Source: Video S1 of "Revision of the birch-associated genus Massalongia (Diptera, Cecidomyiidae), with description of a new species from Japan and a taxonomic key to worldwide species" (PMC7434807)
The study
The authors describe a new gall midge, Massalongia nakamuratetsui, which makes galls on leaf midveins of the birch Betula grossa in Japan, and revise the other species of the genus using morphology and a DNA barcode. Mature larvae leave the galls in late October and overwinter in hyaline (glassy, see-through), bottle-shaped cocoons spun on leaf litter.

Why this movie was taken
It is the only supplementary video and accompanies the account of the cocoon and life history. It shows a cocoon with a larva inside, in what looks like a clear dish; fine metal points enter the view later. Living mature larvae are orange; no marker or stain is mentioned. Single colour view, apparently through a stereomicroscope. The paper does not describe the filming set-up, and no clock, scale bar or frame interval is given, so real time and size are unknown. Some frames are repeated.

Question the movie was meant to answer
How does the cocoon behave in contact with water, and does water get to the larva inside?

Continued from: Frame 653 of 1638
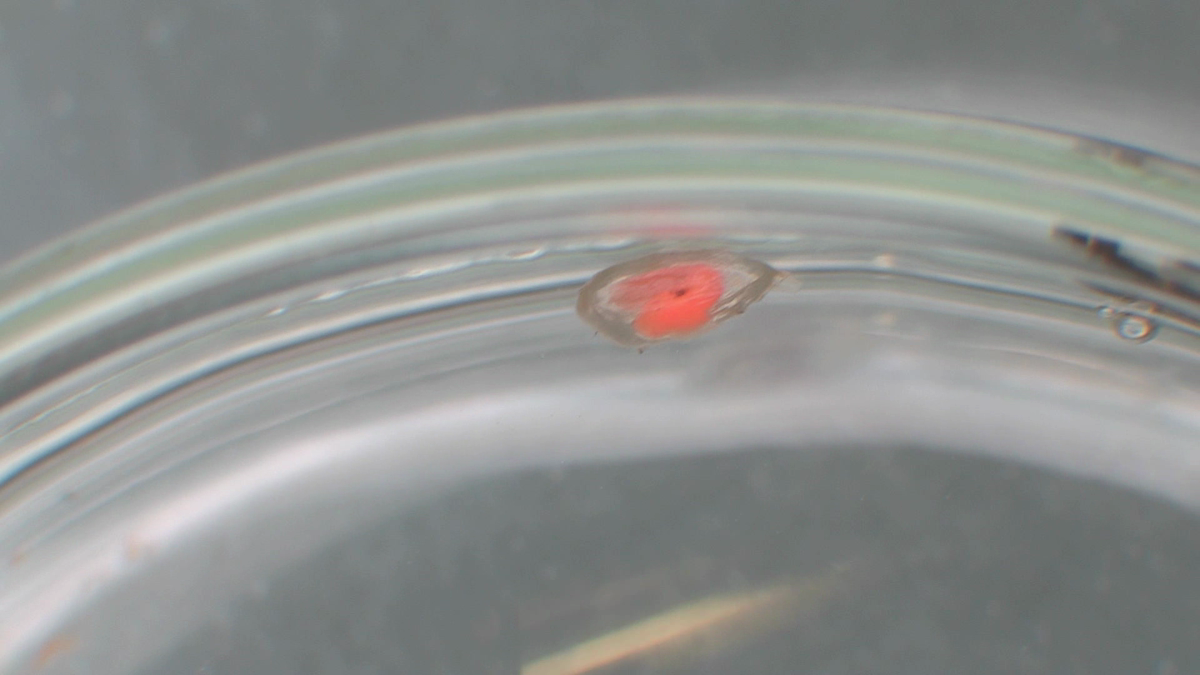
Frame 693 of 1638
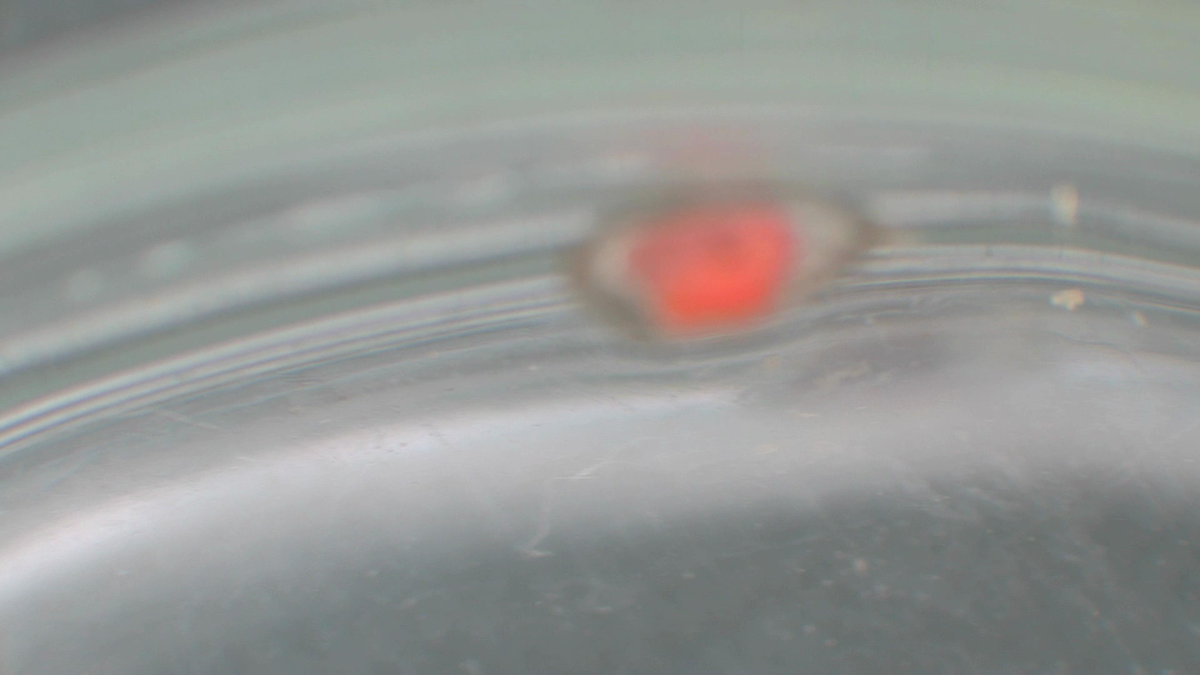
The cocoon remains untouched at the dish wall, and neither it nor the larva visibly changes. First it rests steadily apart from slight shifts shared with the dish; then the view is enlarged and the focus moves deeper, so the larva's apparent growth and lost detail are not biological.

The change in focus does add evidence about depth. Fine scratches and specks, probably on the dish floor, become sharp as the cocoon and the dish rim blur, whereas earlier the cocoon and rim were clear together. The cocoon therefore probably sits well above the floor, as expected of an air-holding capsule at the water surface. This argues against it having sunk after the dunkings, although a wet film or the meniscus at the wall could also support it.

A pale margin still surrounds the larva at both ends, but with the crinkles and dark spot now blurred, these last views cannot test for seepage or small larval movements.

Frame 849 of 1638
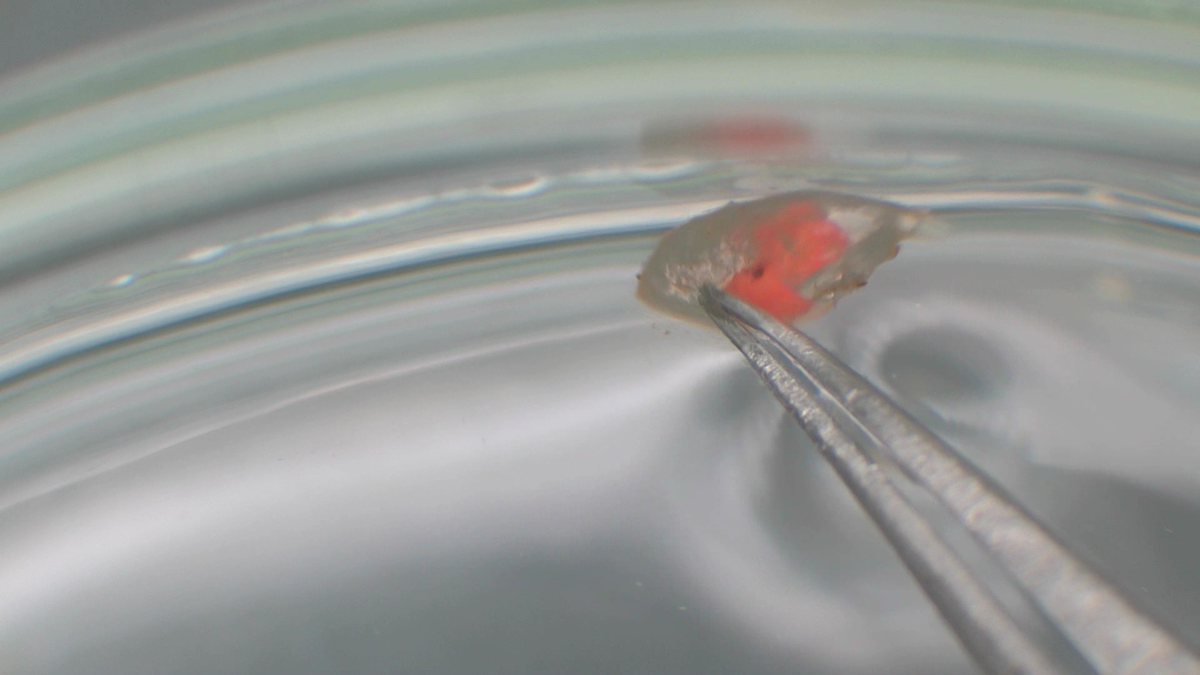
The cocoon stays at the water's edge through another untouched rest, then rolls or tilts as the forceps press on its rounded end. When focus returns, cocoon and dish rim sharpen together while the floor scratches vanish, again placing the cocoon near the surface. The larva's outline and dark speck then hold steady, as expected of a quiescent larva.

The larva is still divided into a streaked, veiled part and a smooth, brighter part, the same pattern as before the view was enlarged. The smooth part still spans about a third of the cocoon's length, so nothing inside has visibly shifted or spread during the rest. Perhaps the larva presses against the silk on the bright side, while gas or crinkled silk veils the rest; refraction at a waterline is another possibility.

The forceps then bend the water surface and displace the cocoon slightly toward its neck. The larva now appears shifted that way, leaving a greyish rounded end where the crinkled rim is less distinct. Passive sliding or a new viewing angle explains this best; no water front is seen, but local wetting or seepage cannot be excluded. The wall shows no obvious tear.

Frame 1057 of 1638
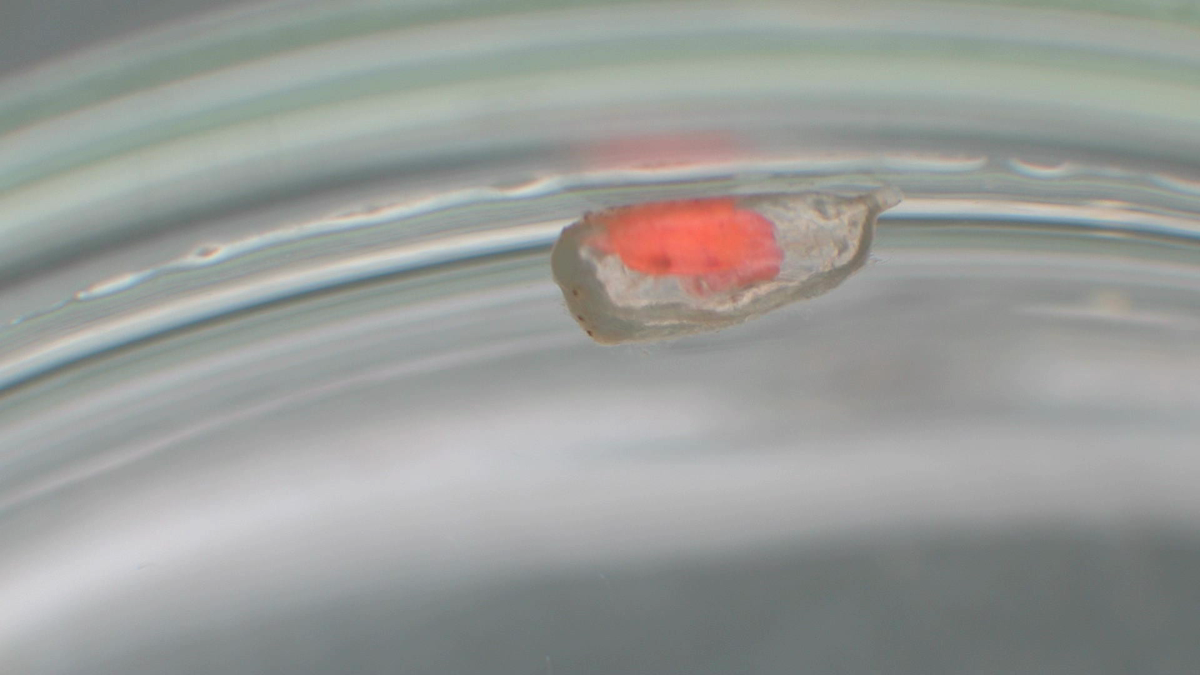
The cocoon goes through another dunking and then crosses back to the water's edge with nothing touching it, as a gas-filled capsule would. The forceps first press and roll it at its rounded end, so that a new side faces up and the larva lies along the wall. They then shift to the neck and finally straddle the cocoon. It slips backward between the shafts where the surface is bent and leaves the view (frames 1003 to 1024), much as in the earlier escape. The tips stay empty and then withdraw. Only then does the cocoon come back into view, cross open water, and reach the wall within about six frames (1042 to 1048), more than its own length away. No tip accompanies it across, so meniscus attraction on a floating body explains this better than carrying by the forceps.

The crinkled pale area that was indistinct under pressure is plain again after release, favouring a viewing-angle change over flooding. It still meets a smooth, greyish outer rim at a sharp edge, perhaps where trapped gas meets wetted silk. No visible front crosses it, but slow seepage remains possible.

Two dark spots now lie over the larva and similar specks dot the rounded end, as expected of specks on the silk. The larva shows no clear movement of its own.

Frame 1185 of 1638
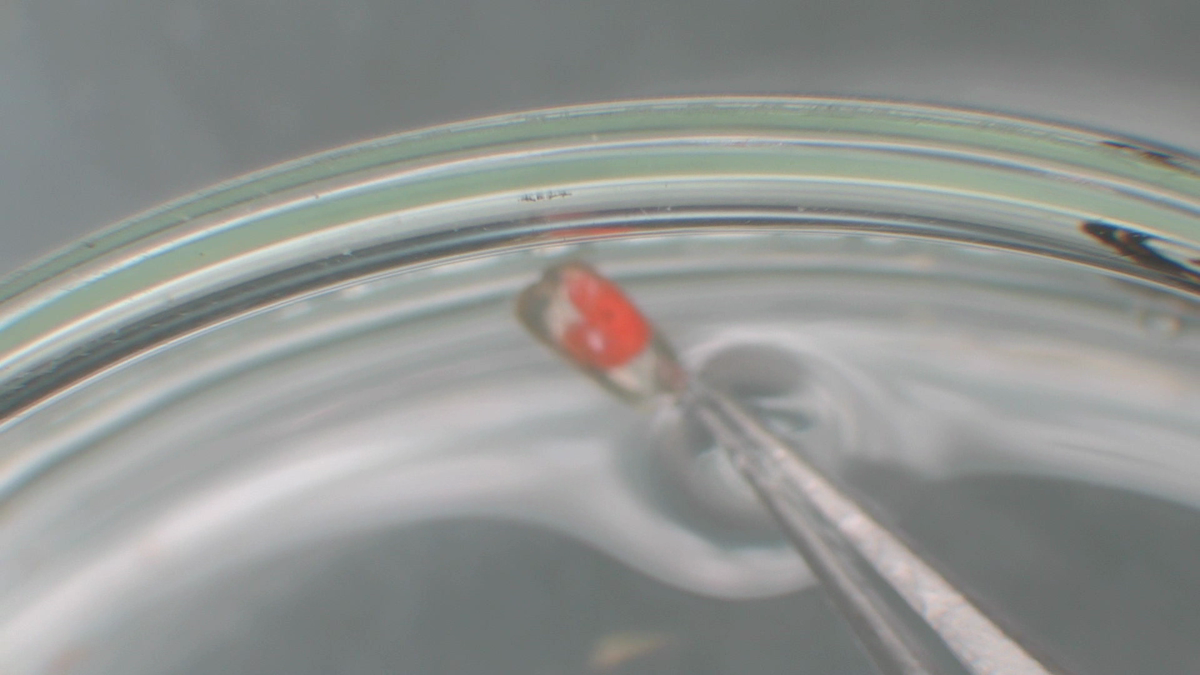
The cocoon rests undisturbed at the water's edge, then is gripped by its neck and swung so that the neck probably goes under, putting the likeliest route for water entry to the test. Before contact, the larva's outline, the dark spots and the sharp border between crinkled pale area and greyish rim all hold steady. This again fits a quiescent larva and shows no fast leak after the earlier dunkings. The tips hover over the neck side for some time without moving the cocoon.

When they press near the boundary between larva and neck, the crinkled pale area turns into a smoother patch and the larva's outline becomes notched, just before the cocoon swings. Pressure may have rolled the cocoon slightly or shifted gas or loose silk inside; active bending is less likely, since it coincides with the touch. The neck then swings to open water in the grip of the tips while the rounded end stays by the wall. The surface is dimpled around the shafts just behind the tips, so at least the neck is probably submerged. The view has also been widened, so the smaller cocoon has not shrunk, though tilt may foreshorten it.

Pale space persists around the larva at the rounded end, with no visible water front.

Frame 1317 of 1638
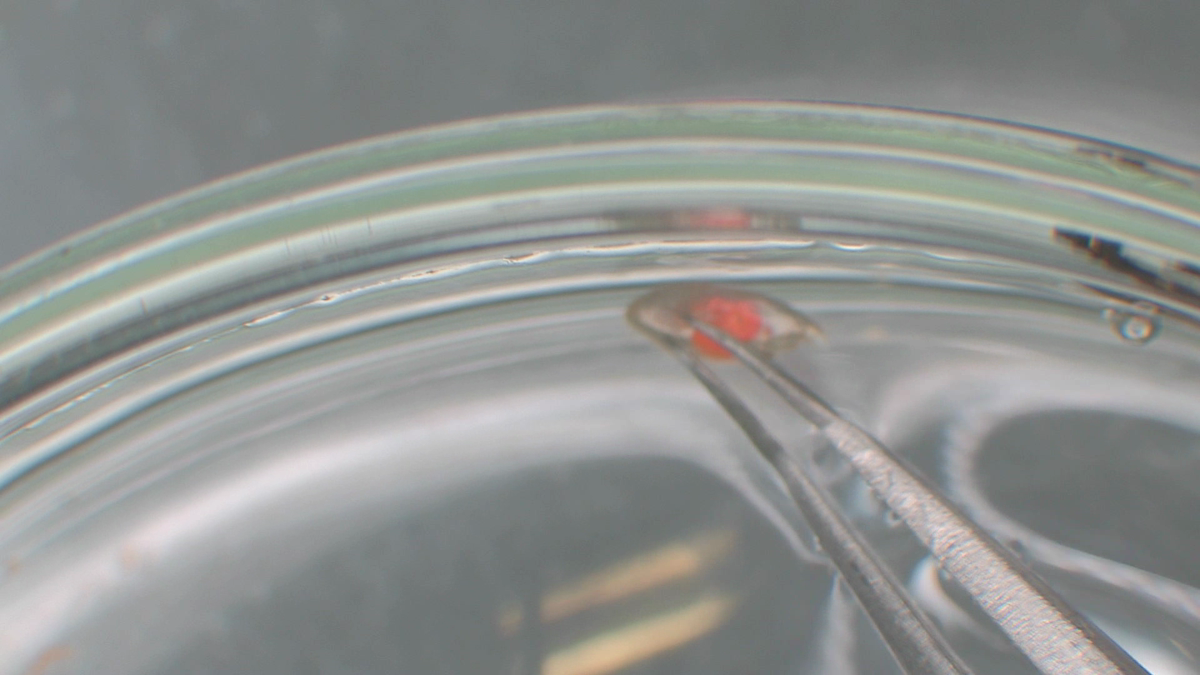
The cocoon swings back along the wall once its neck is released, is swung and rolled again, and is then pushed under. Its rounded end never left the wall during the neck grip; the neck returns within about three frames as the tips lift (1192 to 1195), so this shows surface-tension alignment more than buoyancy. The neck end looks intact and still pale and crinkled, so that test of the likeliest entry route left no visible flooding.

The closed tips then press on the larva and swing the neck out a second time, and when the cocoon is back at the wall a different side faces up. The tips finally straddle the rounded end, and the surface bends around the shafts well behind them. The cocoon moves toward its neck, blurs, and separates further from its image in the wall, as expected if it is being pressed down or away.

The specks now uppermost are those seen in the long rests up to frame 844, so the larva can be compared directly. Its smooth, bright part has narrowed from about a third to about a fifth of the cocoon's length, and begins further from the rounded end. Viewing angle alone does not explain that. The larva may have slid or pulled away from the silk, or a boundary between gas and wetted silk may have moved during the handling. Pale space persists at both ends with no visible water front.

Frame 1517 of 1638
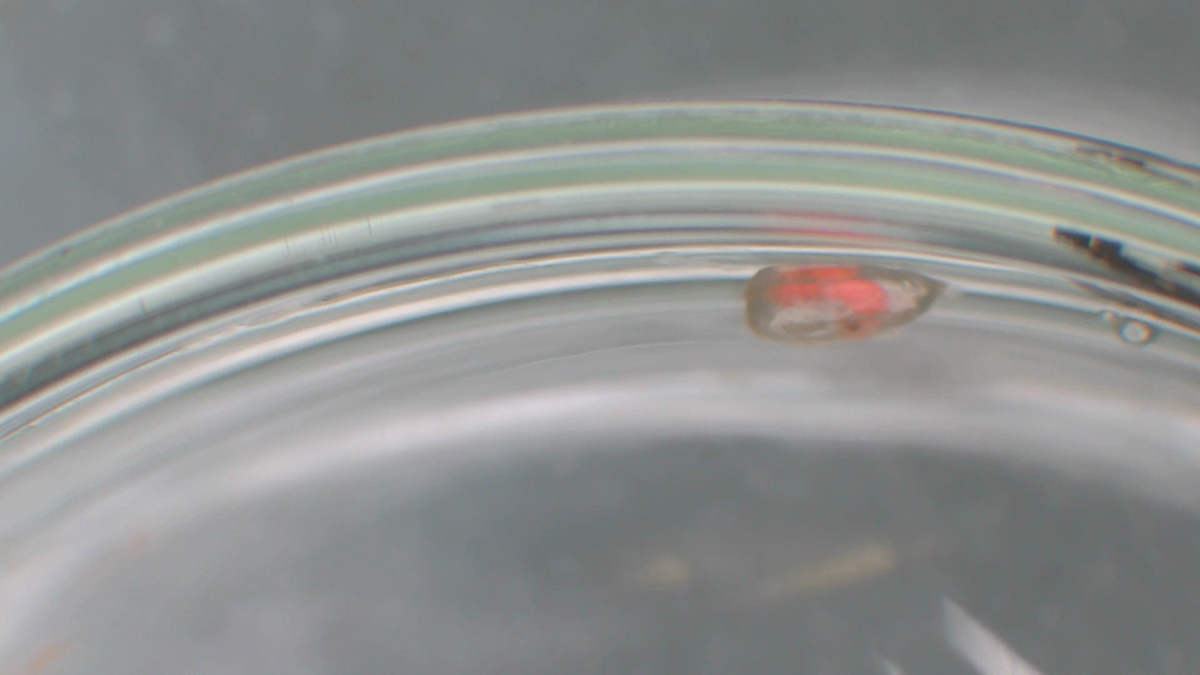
The cocoon is pushed under twice and each time returns to the water's edge by itself, so its buoyancy now looks repeatable. In the first dunking the forceps press it deeper: the water surface meets the shafts far behind the tips, and the cocoon tilts and blurs. As the tips pull back it springs clear of them, and by frame 1372 it lies at the wall, further along toward its neck. Between dunkings the forceps pull it about, and around frames 1438 to 1444 a ring of bent water outlines it, perhaps because it is lifted partly out. They then force it down again. It slips free at frame 1498 and is against the wall by frame 1501, while the tips are still under water beside it, so they did not carry it. Trapped gas probably supplies the lift.

The silk wall keeps its bottle outline, and crinkled pale space persists at both ends without a visible water front. After the first dunking the side facing up is the one seen near frames 193 and 262, yet the larva's smooth, bright part has shrunk from about 0.30 to 0.15 of the cocoon's length beside the same dark speck. Rolling alone does not explain this. The larva may have slid or changed its contact with the silk, or gas and water may have moved along the wall, so slow seepage remains possible.

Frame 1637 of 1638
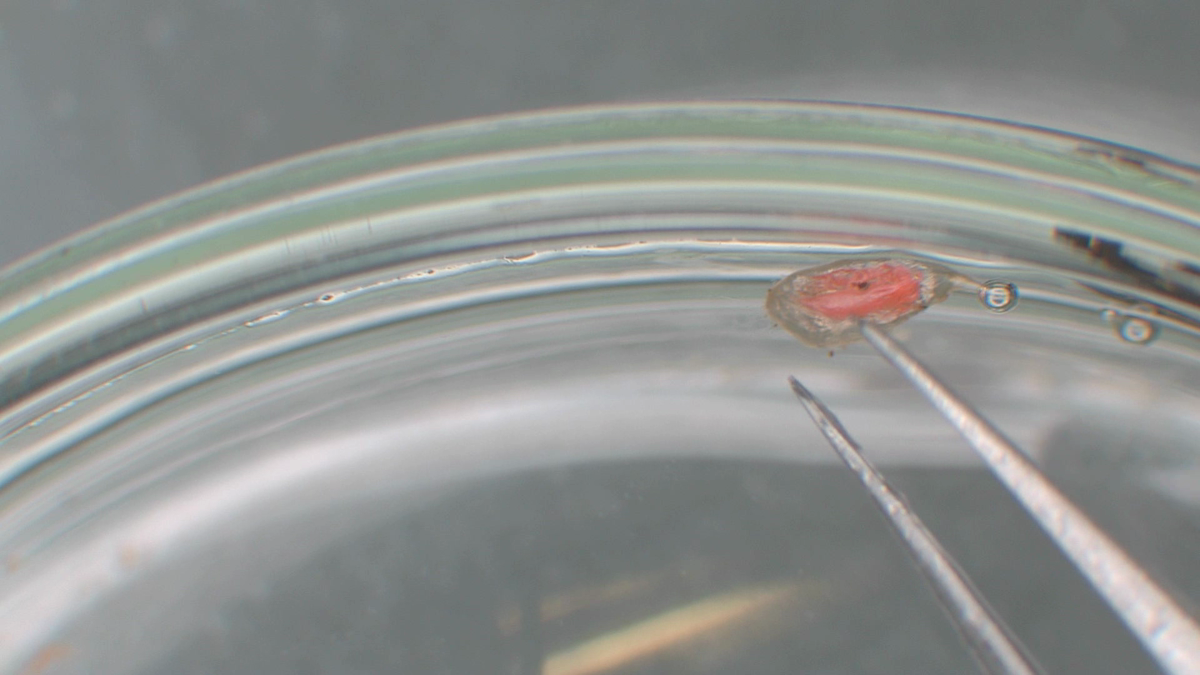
The cocoon now loses gas through its neck. Until frame 1555 the thin neck carries no bubble; within three frames, as the forceps press on the silk between larva and neck, a bubble swells at the neck's tip and stays there. The tips are at the side of the bottle, not at the neck's end, so pressure on trapped gas explains it far better than a bubble brought by the forceps. The neck therefore seems to be a gas outlet and a possible water entry point. When the tips let go, the bubble's ring narrows by about a third, perhaps because the rebounding wall draws some gas back in, although the bent surface may have magnified it before. It then keeps its size.

The larva shows a smooth bulge toward open water that holds steady until the forceps press. The press rolls the cocoon a little. The bulge then fades step by step while the cocoon and dark speck stay still, and new bright crinkles mark the neck end. The total visible larval area hardly changes, so the larva or silk may be losing contact there as gas and liquid rearrange inside; larval movement is also possible.

The cocoon still lies at the water's edge with pale crinkles around the larva, so it is not obviously flooded. The outline looks more ragged, however, and sharper focus may only be revealing this. The movie ends with strong evidence of buoyancy and of trapped gas, but not of lasting dryness.

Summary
A mature gall midge larva lies inside a silk bottle, probably with trapped gas, at the edge of the water in a dish (frame 1). Silk and gas together would make a light capsule, which surface tension draws to the meniscus and lines up with the wall. Forceps swing the cocoon about, turn it end for end and hold it under water many times (for example before frames 345, 437, 537, 1057 and 1517), and each time it regains the water's edge. Several returns are visible with no tip carrying it (around frames 250, 418, 1045 and 1501). Between dunkings it rests there untouched (around frames 577–840), and neither wall nor larva visibly changes. The wall keeps its bottle shape through most of this handling. The larva's outline changes mainly as the cocoon rolls, with no clear movement of its own, but by frames 1300–1405 its smooth, bright part has narrowed even when the same side faces up. Late on, pressure forces a bubble out at the neck tip (frame 1558). Real times are unknown.

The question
The movie answers this partly. The cocoon floats: it comes back from under water when released, once while the tips were still submerged beside it (frames 1498–1501), and a focus change places it well above the dish floor (frame 693). The bubble squeezed from the neck (frames 1555–1558) indicates that gas was inside even after all the dunkings. Whether water reaches the larva is not settled. Pale, crinkled space persists around the larva and no water front is seen (frames 645, 1057, 1517), so nothing suggests rapid flooding. However, the greyish rim could be wetted (frame 1057), the narrowing smooth part (frames 790 to 1540) could mark gas and water shifting inside, and a neck that lets gas out may let water in. Brief dips cannot show lasting dryness.

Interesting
The neck is probably a gas outlet. The bubble appears at its tip within three frames as the forceps press the flank, and its ring narrows by about a third on release (frames 1558–1570), perhaps as gas is drawn back. That would make the neck both a breathing route and a weak point. Confidence is moderate to high for the outlet, low for the drawing back. Seal the neck, or press cocoons gently in dyed water, and look for bubbles and dye.

The contact between larva, silk and gas changes with handling. The smooth, bright part falls from about a third of the cocoon's length (frame 790) to about a fifth (frame 1300) with the same specks uppermost. Confidence is high that it narrowed, low about why: larval sliding, lost contact, or a moving wet boundary. Micro-CT of dry, dunked and soaked cocoons would separate these, and would show whether the sharp border between crinkled and greyish zones (frame 1057) is an inner lining.

Floating might let rain or meltwater carry larvae, or keep them near air. The buoyancy is well supported, but its use is a guess. Measure floating time and larval survival on flooded litter, comparing intact and punctured cocoons.

